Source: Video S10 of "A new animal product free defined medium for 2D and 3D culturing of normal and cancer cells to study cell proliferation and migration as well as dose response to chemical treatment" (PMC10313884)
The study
The authors describe a culture medium containing human proteins instead of animal serum, and try it with normal and cancer cell lines in growth, drug-response and cell-movement assays.

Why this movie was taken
It is one of a set of spheroid-edge movies, with and without fibroblasts and with and without drug. Here human breast cancer JIMT-1 cells and human cancer-associated fibroblasts (CAFs) were formed into mixed spheroids, placed on flat Primaria plastic in the defined medium and treated with 100 nM paclitaxel. Label-free phase holographic microscopy (HoloMonitor M4, single panel), one image every 5 min for 72 h, starting with the spheroid edge at the edge of the field. The signal is the phase shift of light: thicker parts of cells show, very thin cytoplasm may not. The colour scale is not explained, no marker separates the two cell types, and no clock or scale bar is visible.

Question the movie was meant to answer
How do cells at the edge of a mixed JIMT-1/CAF spheroid behave over three days in paclitaxel?

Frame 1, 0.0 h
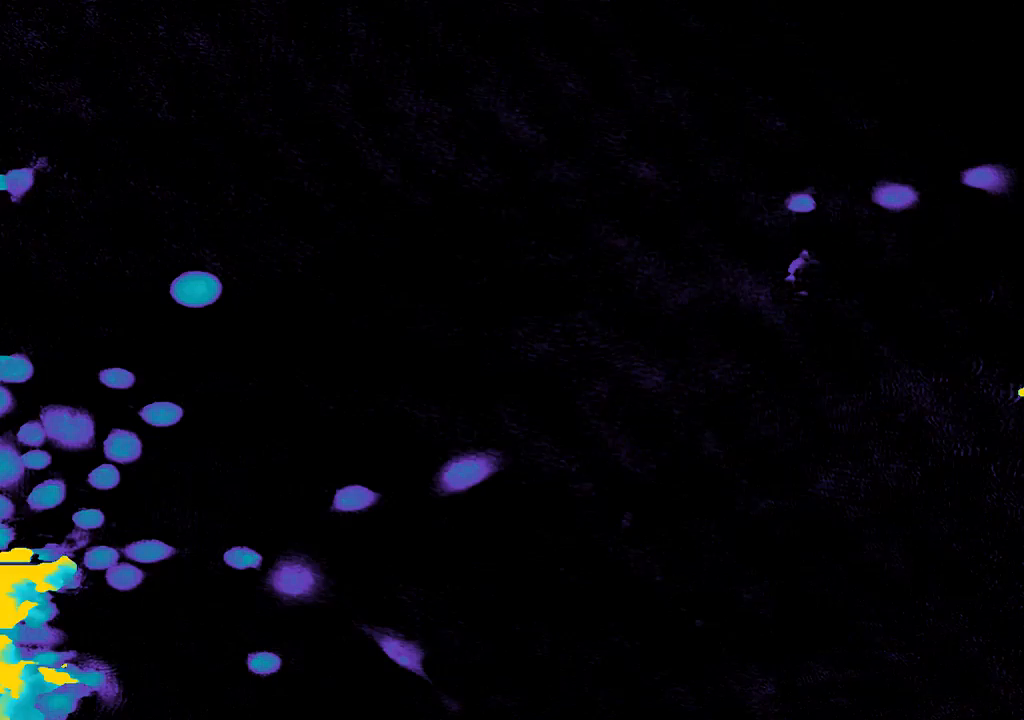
The system is a breast tumour in miniature: epithelial JIMT-1 cancer cells packed with cancer-associated fibroblasts, now resting on a flat adhesive surface. Cell-cell junctions and matrix hold such spheroids together, while integrin adhesions and actin-driven protrusion let edge cells crawl out onto the plastic. In other systems CAFs lay down matrix and may lead or assist cancer cells. Paclitaxel stabilises microtubules, so dividing cells typically stall in mitosis, then die or slip out undivided, often multinucleated; it can also disturb the polarity of migrating cells. The movie can therefore probe dispersal, division and survival together.

At the start, the spheroid occupies one corner as a mass many cells thick, its abrupt internal steps probably phase-reconstruction errors rather than structure. Separate cells already lie around it, densest near its margin, with a few far across the plastic; whether they crawled there or were shed during placement cannot be told. Most are compact ovals, though their thin cytoplasm may extend unseen. A few are broader and thinner, suggesting spreading, and one tapered, spindle-shaped cell is CAF-like, though shape alone cannot identify it. One isolated, smooth, thicker cell could be mitotic or simply poorly attached. No drug effect can be judged yet.

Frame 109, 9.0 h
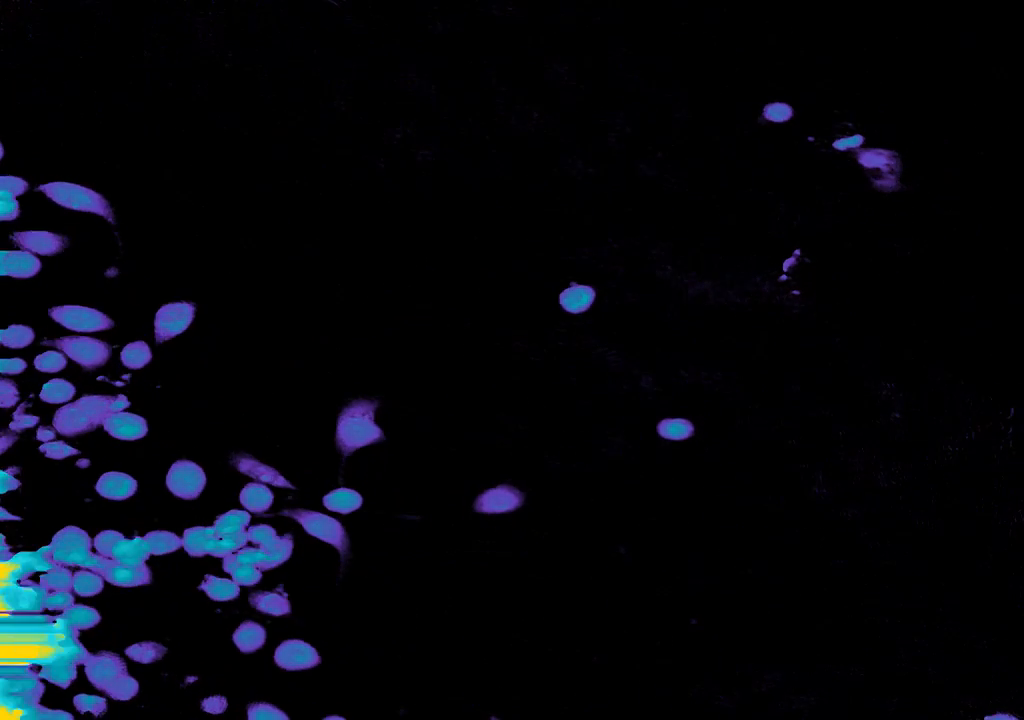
The spheroid is opening outward, and both crawling and division still work this early in paclitaxel. The thick, smooth cell left open earlier was very probably mitotic: within 1.5 h two similar cells sit side by side in its place, then flatten and elongate. One division does not show that the drug fails, since this cell may have built its spindle before enough drug entered.

Cells at the margin loosen into individuals and small clusters, so the populated zone advances. They probably release neighbours and gain traction on the plastic. One compact cell crosses roughly a third of the field between 4.5 and 9 h at a steady crawl. Another enters from the far border at 5.0 h, covers almost a third of the field inward within an hour, then stays in one place to 9 h. Its first jump, about four cell lengths in 10 min, is far faster than its neighbours crawl, so it was probably drifting or rolling before it attached; not every cell on the plastic has walked out of this edge.

The broad, thin cell and several spindle cells extend tapered processes and repeatedly reorient, as CAFs often do. Some touch compact clusters, but guidance by CAFs is not shown. Scattered fragments could mean some death; no general mitotic stalling is evident.

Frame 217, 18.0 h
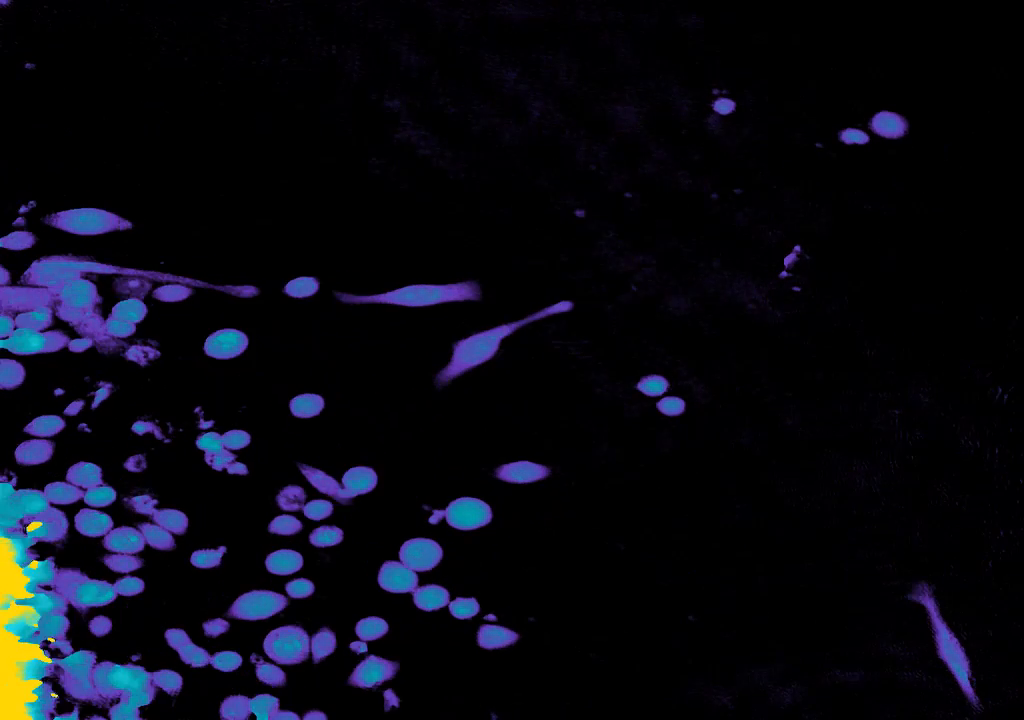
The spheroid keeps dispersing in paclitaxel, its CAF-like cells polarise strongly, and compact cells still complete division. Two clear splits occur well after the start: a compact cell beyond the margin separates into two equal cells at about 12.4 h, and an isolated one does so at 13.6 h, an hour after the neighbour it had met crawled away. Both produce two rounded daughters, so these cells assembled a working division machinery, though chromosome errors would be invisible here.

The marginal clusters break into mostly single cells or loose chains that advance across the plastic. The broad cell beyond the margin narrows, extends a long process by 15 h and pulls its body outward after it. Far from the mass, a thick, rounded body at the field's border elongates into a spindle by 15.3 h. In fibroblasts, actin drives such processes while microtubules maintain elongation, so drug-stabilised microtubules evidently still permit polarity here. The compact, probably JIMT-1, cells spread on all sides rather than trailing behind the spindles, so leadership by CAFs remains unsupported.

Survival looks mixed. Grainy, broken bodies accumulate among the marginal cells, and one isolated cell turns ragged by 16.5 h, then shrinks beside small fragments, probably dying. Without an untreated control, the drug cannot be blamed.

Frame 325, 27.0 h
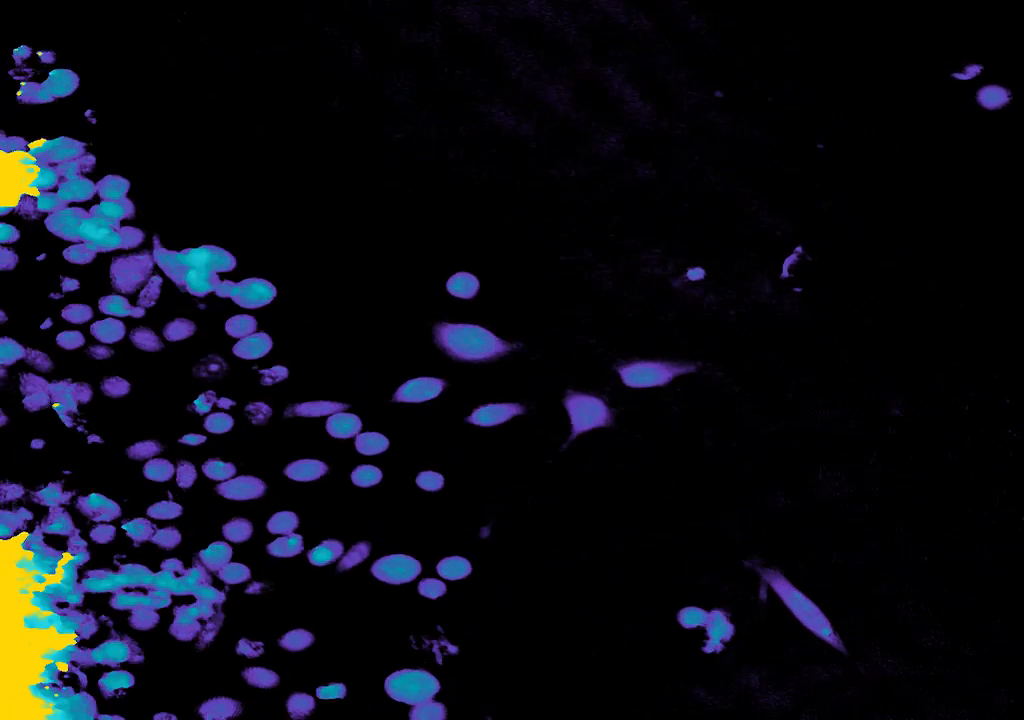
The spheroid keeps feeding cells onto the plastic, but the outer front gains little ground because its crawlers keep turning and changing shape. The zone beside the mass instead fills in and extends along the edge, with a second thick cluster emerging by 25.5-27 h. Tissue may be moving or piling up there, although phase errors make its thickness unreliable.

Leading spindles shorten into fans with trailing tails, then elongate again. The far spindle broadens by 24 h, becomes compact, then re-extends closer to the spheroid. Such cycles fit repeated loss and rebuilding of an actin-driven front. Paclitaxel could weaken directional memory, but fibroblasts also turn spontaneously.

Division and death run side by side. A large, smooth cell splits into two large daughters at about 18.4 h, a marginal cell into two small ones at 24.7 h, and another large cell probably divides at 23 h, so mitosis can be completed a day into the recording. Nearby, a large cell already grainy at its rim at 18 h is riddled with holes by 20-22 h and breaks into fragments, probably dying. Death after mitotic arrest is possible, but its earlier mitosis is unproven. Most cells remain intact, with no population-wide rounding.

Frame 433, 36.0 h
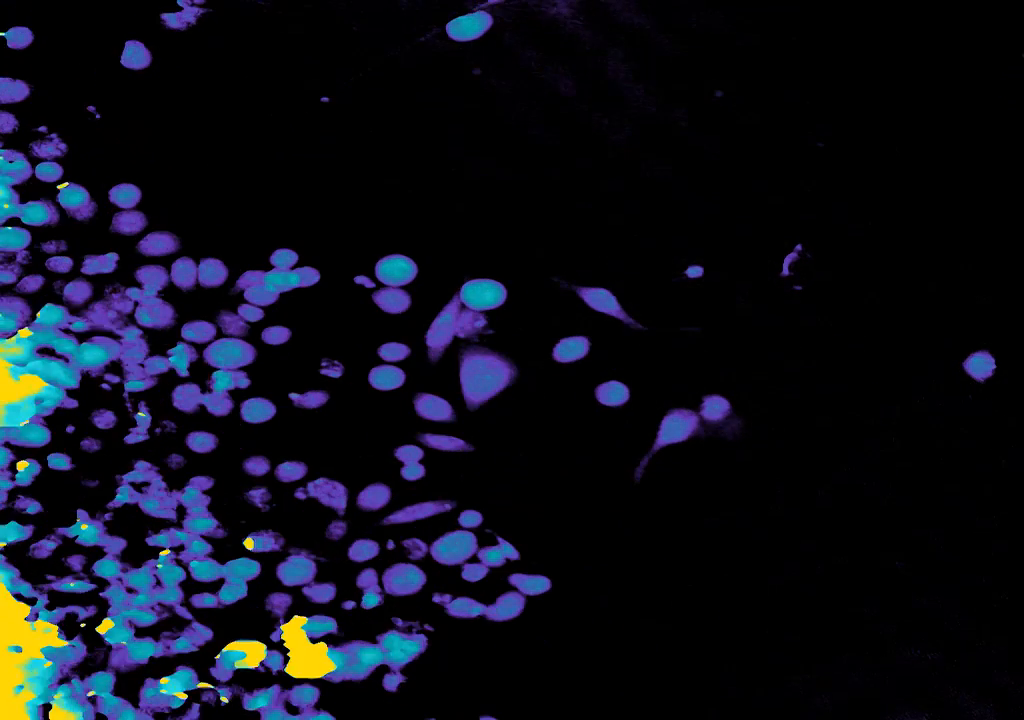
Dispersal now looks partly shared between cell types. From about 31 h a fan-shaped, CAF-like cell and a thick, compact cell travel together along the open plastic, still touching at 34.5 h and covering roughly a fifth of the field. Adhesion may couple them, but which cell pulls is not shown. Contact does not guarantee transport: a similar pair ahead of the margin barely advances after 33 h, while a lone compact cell, probably from that cluster, runs steadily outward. The far spindle swings round, compacts at 31.5 h, re-extends, and has apparently left the field by 36 h. Repolarisation therefore still works in paclitaxel.

Division still works too: at 28.4 h a compact cell near the outer margin separates into two small, equal cells that drift apart over the next hour.

Beside the mass, smooth cells increasingly merge into a ragged, connected layer, probably overlapping live cells mixed with dying ones and perhaps matrix. The second thick cluster noted earlier dispersed by 30 h, so it was not a stable outgrowth; new thick patches flicker and may be phase errors. Large, smooth cells could be mitotic or multinucleated, but with a cell still dividing, widespread arrest is unlikely.

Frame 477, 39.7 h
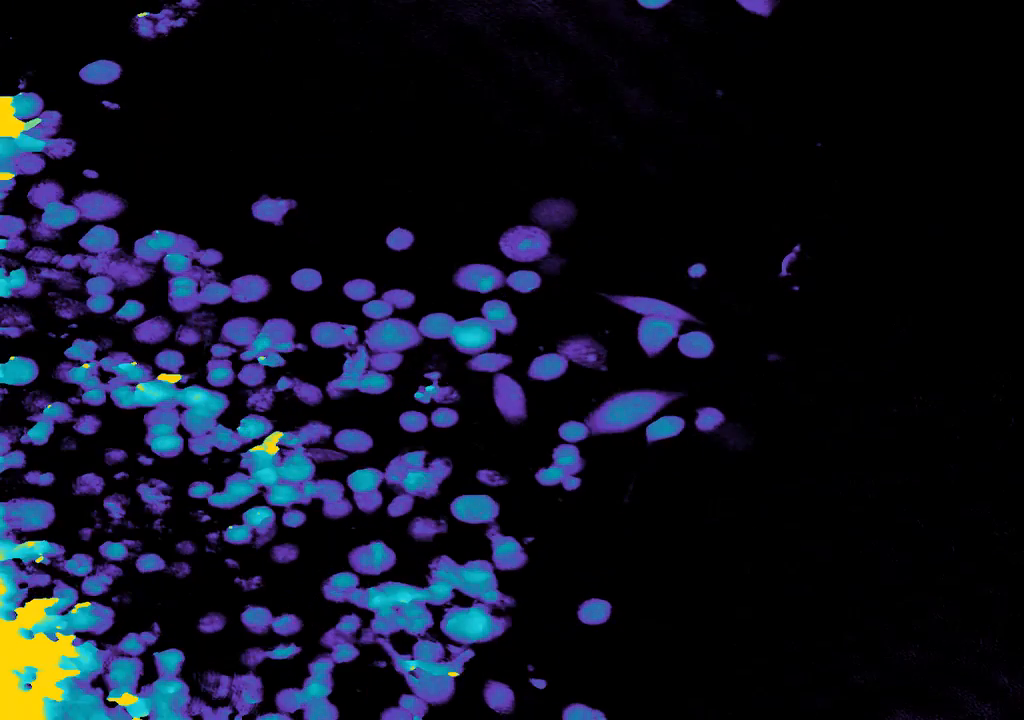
The spheroid is still feeding the margin by outward migration. A thick patch beside the mass shifts outward from about 37 h, then thins into chains and smaller clusters by 39.7 h. The ragged layer noted earlier also opens into gaps and separate cells, so it was not a stable sheet. Density rises too fast and widely for division to be the obvious cause; recruitment is more likely.

Near the field's border, a thin, CAF-like fan advances ahead of a touching compact cell from about 37 to 39 h, but they are apart by 39.7 h. This fits temporary leading or coupling, without proving pulling. The tandem pair noted earlier instead stalls. A broad cell catches it by 39.1 h, and the tailed partner then appears to retract its tail, perhaps by contact-induced repolarisation.

Death remains scattered: grainy bodies persist, and one near the front lies in fragments. A faint, round body may be a swollen, failing cell or merely a thinly spread one. Paclitaxel has not visibly stopped migration.

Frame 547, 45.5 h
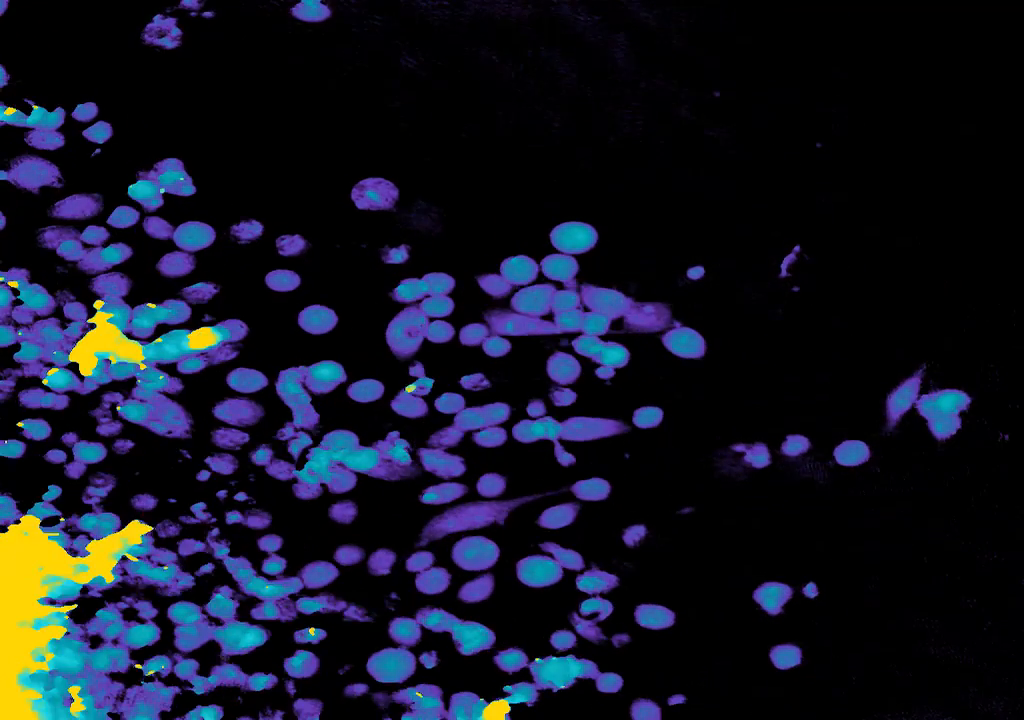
Dispersal continues in paclitaxel, but the CAF-like cells move back and forth rather than steadily outward. The broad front cell that met the tandem pair withdraws roughly a sixth of the field toward the spheroid, passing from triangle to spindle to fan, then extends a long outward process by 45.5 h. Contact or random turning could explain the reversal. Another cell enters from the far border by 40.7 h, travels inward and elongates; whether it is the spindle that left earlier is unknown.

The tailed partner of the tandem pair does not recover its tail: it stays a small, compact cell beside its round companion among the marginal cells. A different front cell, thin and tapered, keeps a process trailing toward the margin and carries two compact cells at its outer tip through 42.6 h. By 43.6 h those compact cells have separated from it and a compact group lies farther out, probably the same cells, later joined by the incoming spindle. Brief adhesion fits better than sustained CAF leadership.

A large, grainy cell stays fixed from 40.7 h while neighbours crawl, perhaps failing. Fragments persist near the mass, but most cells remain intact; the mass's apparent expansion is unreliable given nearby phase errors.

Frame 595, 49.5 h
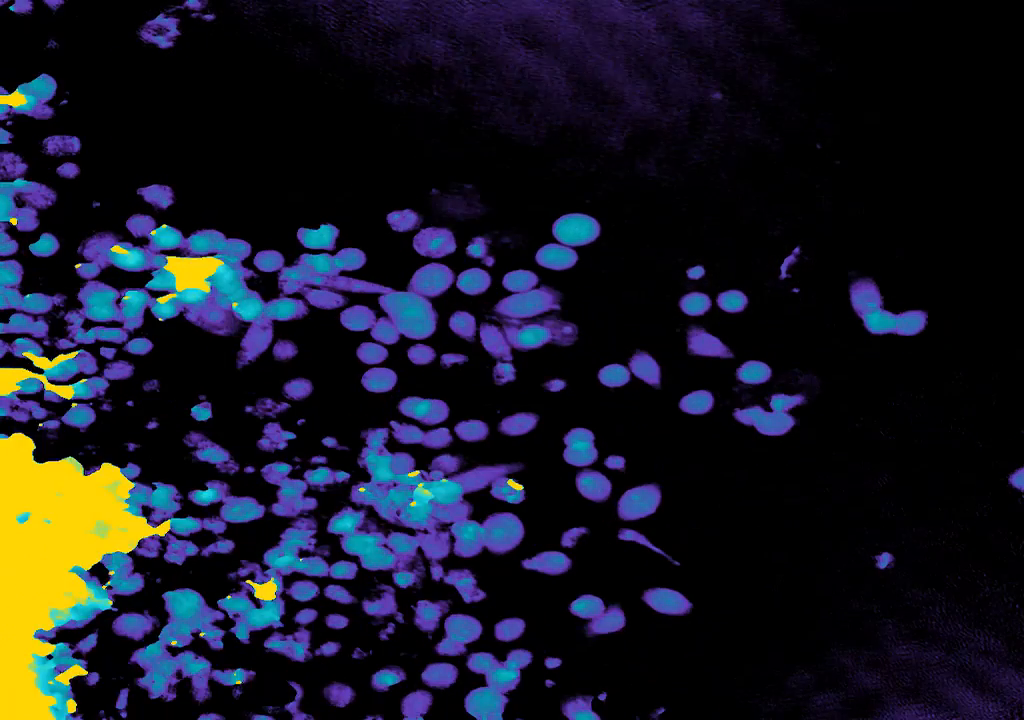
Cells at the margin are now redistributing into clumps and outbound groups rather than spreading evenly. From about 47.5 h intact cells leave a strip between the spheroid mass and the neighbouring thick cluster. By 49.5 h it is nearly empty apart from grainy fragments, while cells crowd that cluster alongside broad, CAF-like cells. Crawling and cell-cell adhesion probably clear it, perhaps aided by CAF traction, though force is not shown; loss of dying cells may contribute.

The compact group around a thin, elongated front cell breaks up, and several members cross open plastic by 48-49.5 h. Farther out, three cells separate and regroup while another reaches the field's border, again favouring brief contacts over fixed pairs.

One large, smooth, rounded cell stays put for four hours without dividing, compatible with mitotic arrest or a multinucleated cell; nuclei are unresolved. The large grainy cell noted earlier leaves its position after 48.2 h, so its immobility was not permanent: it crawled, or it detached and drifted.

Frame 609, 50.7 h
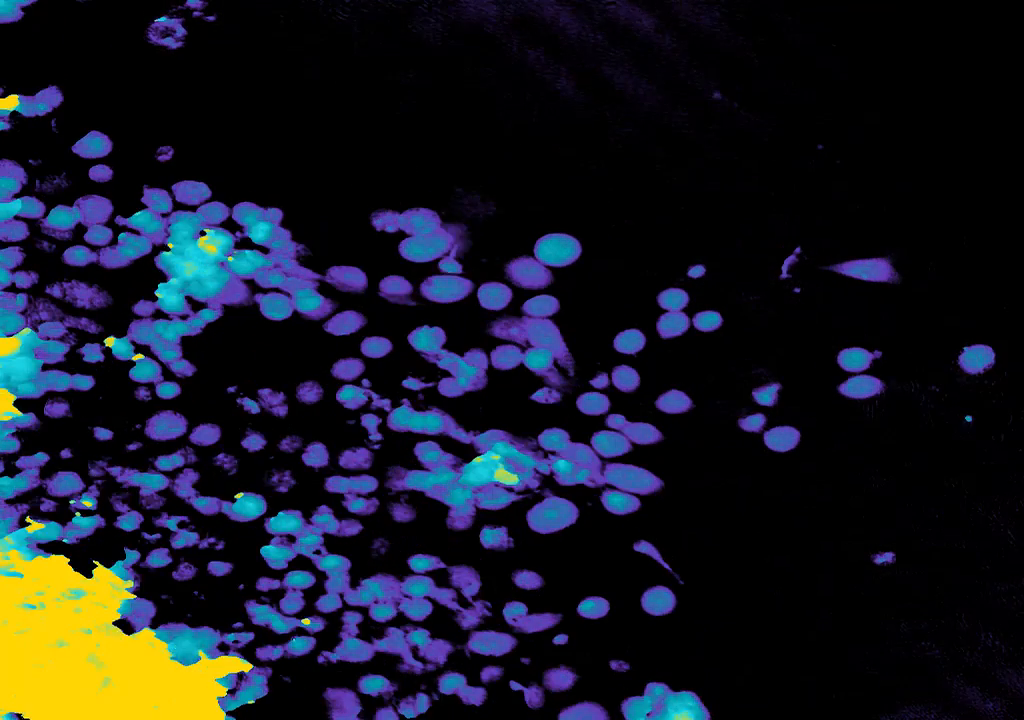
The marginal clumps are behaving as mobile, temporary assemblies rather than settling in place. The cluster nearest the open plastic shifts outward by roughly a twelfth of the field, and compact cells gather at its leading side. Its steady advance suggests collective crawling held by cell-cell adhesion, but exchange of members could look similar. The strip that had nearly emptied now holds several intact cells beside the grainy bodies, so that clearing was local and temporary. The mass's changing outline nearby is too erratic to count as growth or retreat.

Farther out, the linked trio separates by 49.9 h. One member then elongates into a CAF-like cell with a tapered end toward the spheroid, while the other two move away still side by side. A compact cell enters from the far border by 50.5 h, moving inward. Loss of contact probably let the tapered cell repolarise, so polarity is still being rebuilt in paclitaxel. One large, rounded front cell drifts slightly without dividing, leaving arrest possible but unproven.

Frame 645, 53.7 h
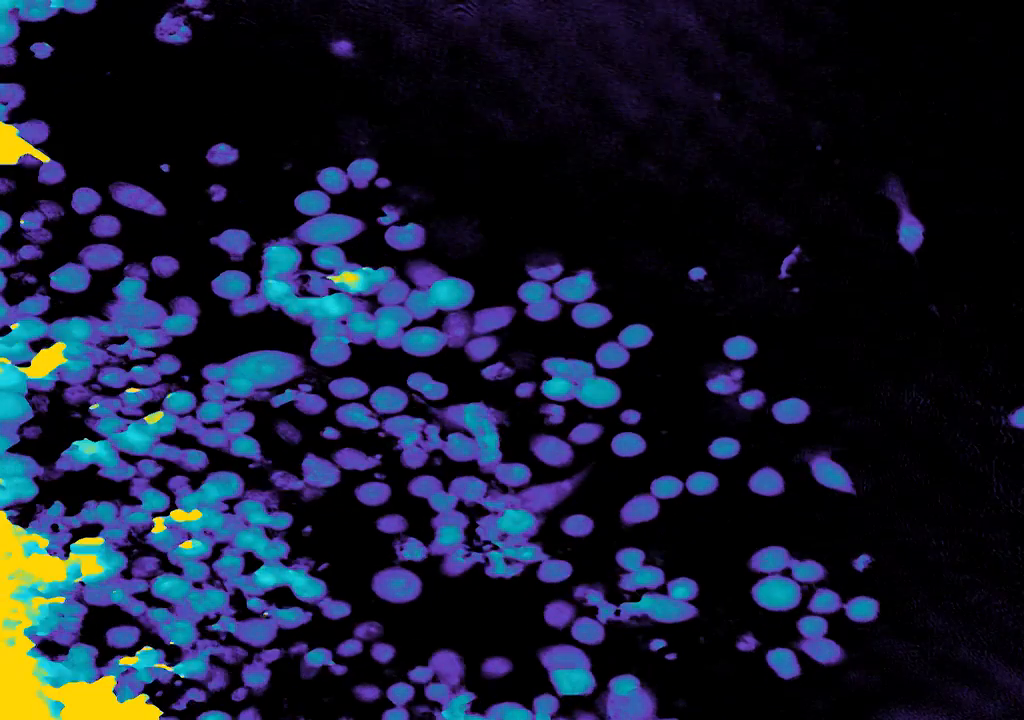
The margin keeps assembling and breaking up groups while cells push outward and divide in paclitaxel. The cluster that had just moved outward now loosens: its compact cells thin into chains, leaving a broad, triangular, CAF-like cell exposed among them by 52.3 h, so this clump had gathered on or around a spread cell. The other cluster, nearer the mass, advances by about an eighth of the field, then opens into an arc with a gap by 53.7 h. Elsewhere, a compact group enters across the field's border at 52.2 h, moves inward and separates into about eight cells by 53.2 h, showing how quickly contacts can be exchanged.

Two rounded cells on the outer side of the margin each split into two equal daughters at about 52.4 h. Mitosis is therefore still being completed more than two days into the recording.

The outer pair meets a third cell by 51.2-51.7 h. By 52.3 h a CAF-like spindle turns back inward while two compact cells head out across the border, again unlike lasting leadership. The tapered cell beyond them hardly travels but swings its process through roughly a right angle, probably rebuilding its polarity.

One large, smooth, rounded cell moves back toward the spheroid without dividing. Such movement favours a motile, perhaps multinucleated cell over mitotic arrest, though passive transport is possible. Grainy bodies persist without a visible wave of death.

